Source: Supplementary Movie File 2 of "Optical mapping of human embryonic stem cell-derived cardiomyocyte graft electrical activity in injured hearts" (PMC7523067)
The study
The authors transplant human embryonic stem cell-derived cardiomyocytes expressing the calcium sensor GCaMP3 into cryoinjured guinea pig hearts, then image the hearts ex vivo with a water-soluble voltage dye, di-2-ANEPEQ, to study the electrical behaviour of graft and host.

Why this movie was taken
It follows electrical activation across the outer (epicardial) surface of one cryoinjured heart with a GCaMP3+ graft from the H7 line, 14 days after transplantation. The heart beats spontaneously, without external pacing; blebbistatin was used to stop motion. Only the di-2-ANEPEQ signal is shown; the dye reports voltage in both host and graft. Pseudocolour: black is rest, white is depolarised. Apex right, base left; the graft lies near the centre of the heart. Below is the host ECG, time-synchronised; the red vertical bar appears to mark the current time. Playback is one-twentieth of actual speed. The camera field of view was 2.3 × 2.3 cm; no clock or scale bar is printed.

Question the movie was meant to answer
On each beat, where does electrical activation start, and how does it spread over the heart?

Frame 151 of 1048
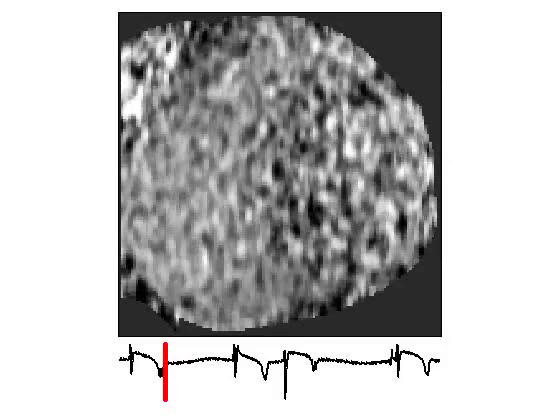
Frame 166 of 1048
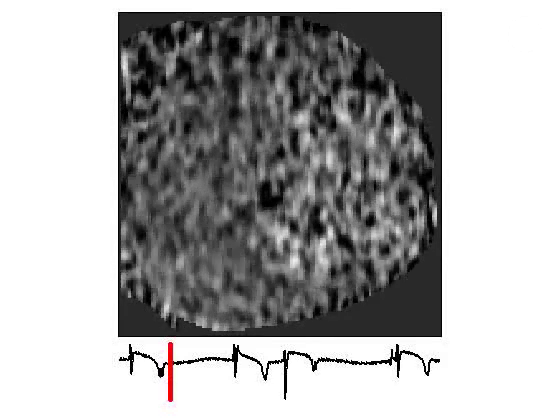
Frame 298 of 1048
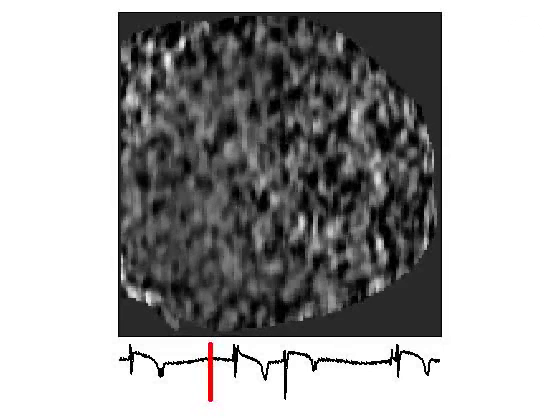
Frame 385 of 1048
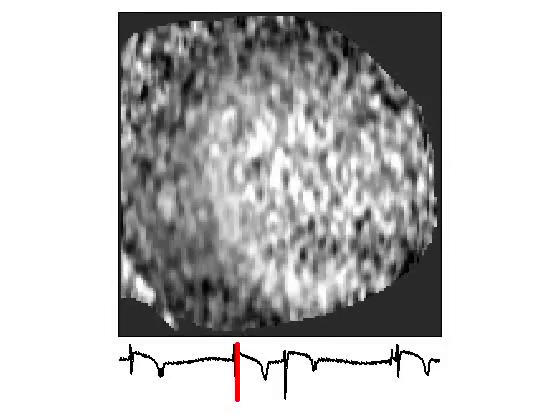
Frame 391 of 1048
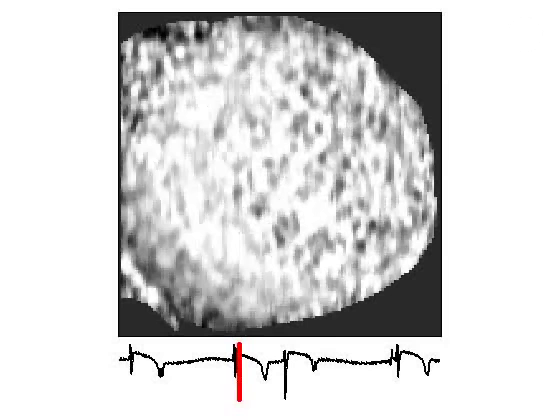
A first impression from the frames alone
A faster, steady atrial rhythm appears dissociated from the ventricle, making the central beats possible graft-driven escape beats. Seen: sharp ECG deflections near frames 137, 387, 638 and 890 are each followed by compact firing of the corner near frames 149, 401, 655 and 907. The spacing is about 252 frames and does not change around the premature ventricular beat. The ventricular intervals are about 339, 167 and 367 frames. Inference: atrial impulses are usually not conducted, and the ventricle does not disturb the atria. The graft or another ventricular focus may therefore set the ventricular rate because AV conduction is poor, not because it outpaces a sinus rhythm that conducts. That changes the meaning of graft trigger from arrhythmia to possible escape pacemaker. The brightening near 401 is partly confounded by a shift in recording level.

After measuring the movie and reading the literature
Atrium and ventricle beat independently in grafted heart
In this one recording the upper chamber fires four evenly spaced times without a fixed link to the four ventricular beats, and two of those beats clearly begin in the graft region, so the graft may be acting as a slow backup pacemaker rather than overrunning a normally conducted rhythm.

What cannot be tested comes first. There is no atrial or His electrogram, no pacing, no graft calcium channel for this movie and no recording before dye. All counts come from one heart over about 1.75 s, assuming 30 fps playback.

Does the atrium run on its own? Yes, in 4 of 4 events. The upper-left corner flashes at frames 151.5, 404.5, 657.0 and 909.6, 253.0, 252.5 and 252.6 frames apart; seven other regions lack the series. Each flash follows a small ECG deflection, and the corner is a separate basal lobe in Fig. 4A, anatomically an atrial appendage. Other T waves give no flash. The event near 404 is the weakest. The cycle is about 421 ms, like the 406 ms P-wave cycle in Fig. 4B. The four QRS, at about 38, 379, 542 and 913, keep no fixed delay from it. This is AV dissociation.

Do the ventricular beats start in the graft? Clearly in 2 of 4. Before beats 1 and 2 the graft rises 10.7 and 11.7 standard deviations above the base in diastole; part of the slow ramp before beat 2 is drift, since every region rises. Beat 4 is marginal: the graft leads the apex by about one frame, and against the upper wall z is 1.7. Beat 3, the premature one, starts at the apical/inferior wall, as in the paper's host-paced map. The QRS outlines group beats 1, 2 and 4 apart from 3, modestly.

The escape reading is inference. One graft interval, about 560 ms, is longer than the atrial cycle, so the graft could lead only because atrial impulses did not arrive. I give this 0.6 for beats 1 and 2. Beat 3 may be a late-conducted host beat (0.5). Complete block is not shown: two atrial waves arrived only about 160 ms after a QRS, when the node may have been refractory.

The reading covers this clip only. Fig. 4B, same heart, shows 1:1 conduction with PR about 80 ms and one early beat, so ectopy may hold there. I found no mention of dissociation in the passages read, but Fig. S4B, one further heart with an uncoupled graft, draws it too. That hints at a preparation effect; a related dye can block AV conduction in rodents, untested for this one.

Grafts pacing hearts with deliberate AV block are known. What is left is one spontaneous example that changes how this clip should be read.

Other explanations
1. Corner flashes are repolarisation, motion or display artefact. For: two fall in T waves, one on the brightening near 401. Against: 909 precedes its QRS; T waves of beats 2 and 4 give none; spacing constant within about half a frame. About 0.03.

2. Interference dissociation: ventricular beats keep the AV node refractory without nodal disease. For: P1 and P3 about 160 ms after QRS, P2 about 17 ms after QRS2, P4 about 38 ms before QRS4. Against: the ventricle then waits about 405 and 458 ms after P1 and P3. Sole cause about 0.2; contributor likely.

3. Beat 3 is ventricular ectopy or graft-host re-entry. For: very long PR. Against: host-like apical/inferior start. About 0.45; dissociation stands either way.

4. Graft overdrives conducted sinus rhythm. Against: atrium is faster than the graft interval and not reset. About 0.12 for this clip; may hold for Fig. 4B.

5. Beat 4 is a host, junctional or fusion beat. For: graft lead over apex about 1 frame, z 1.7-4.2 by reference, no slow ramp. Against: QRS like beats 1 and 2. About 0.5.

6. Beats 1 and 2 begin in host tissue near the graft rather than in it. Needs GCaMP. About 0.15.

7. AV failure comes from dye, blebbistatin or perfusion. For: Fig. S4B, one heart with an uncoupled graft; di-4-ANEPPS reported to prolong PQ or block in rat and mouse hearts. Untested for di-2-ANEPEQ; compatible with the main reading.

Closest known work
Nearest opened: PMC11674228 (review, passages), describing hESC-CM clusters pacing guinea pig hearts after AV-node cryoablation with optical mapping. Same: graft drives ventricle when AV conduction is absent. What is left: dissociation that was not deliberately produced, in one cryoinjured grafted heart, with an independent atrial optical signal. Originals not opened.

PMC7523067 (source, opened): same heart, graft-first beats; no mention of atrium, read as ectopy.

PMC6524945 (pig, passages): focal graft VT with sinus rhythm returning after overdrive; the competing situation.

PMC11358004 and PMC6614415 (passages): use AV dissociation as an ECG criterion for graft or ventricular beats.

PMC12900431 (passages): sinus-graft competition as parasystole, modelled.

PMC8222999 (passages): cites AV delay or block with di-4-ANEPPS, another dye.

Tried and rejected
Rejected: repeated frames; non-linear time bar; like corner events at other T waves or midpoints; the same series in seven other regions; extra atrial firings between the four; fixed PR throughout. Withdrawn after a check: that beats 1, 2 and 4 are equally graft-first, and that the graft clock was shown to be reset. Movie 1 gives no atrial test. Not excluded: long-PR 2:1 conduction for some beats, since beat 1 could follow an unseen earlier P.

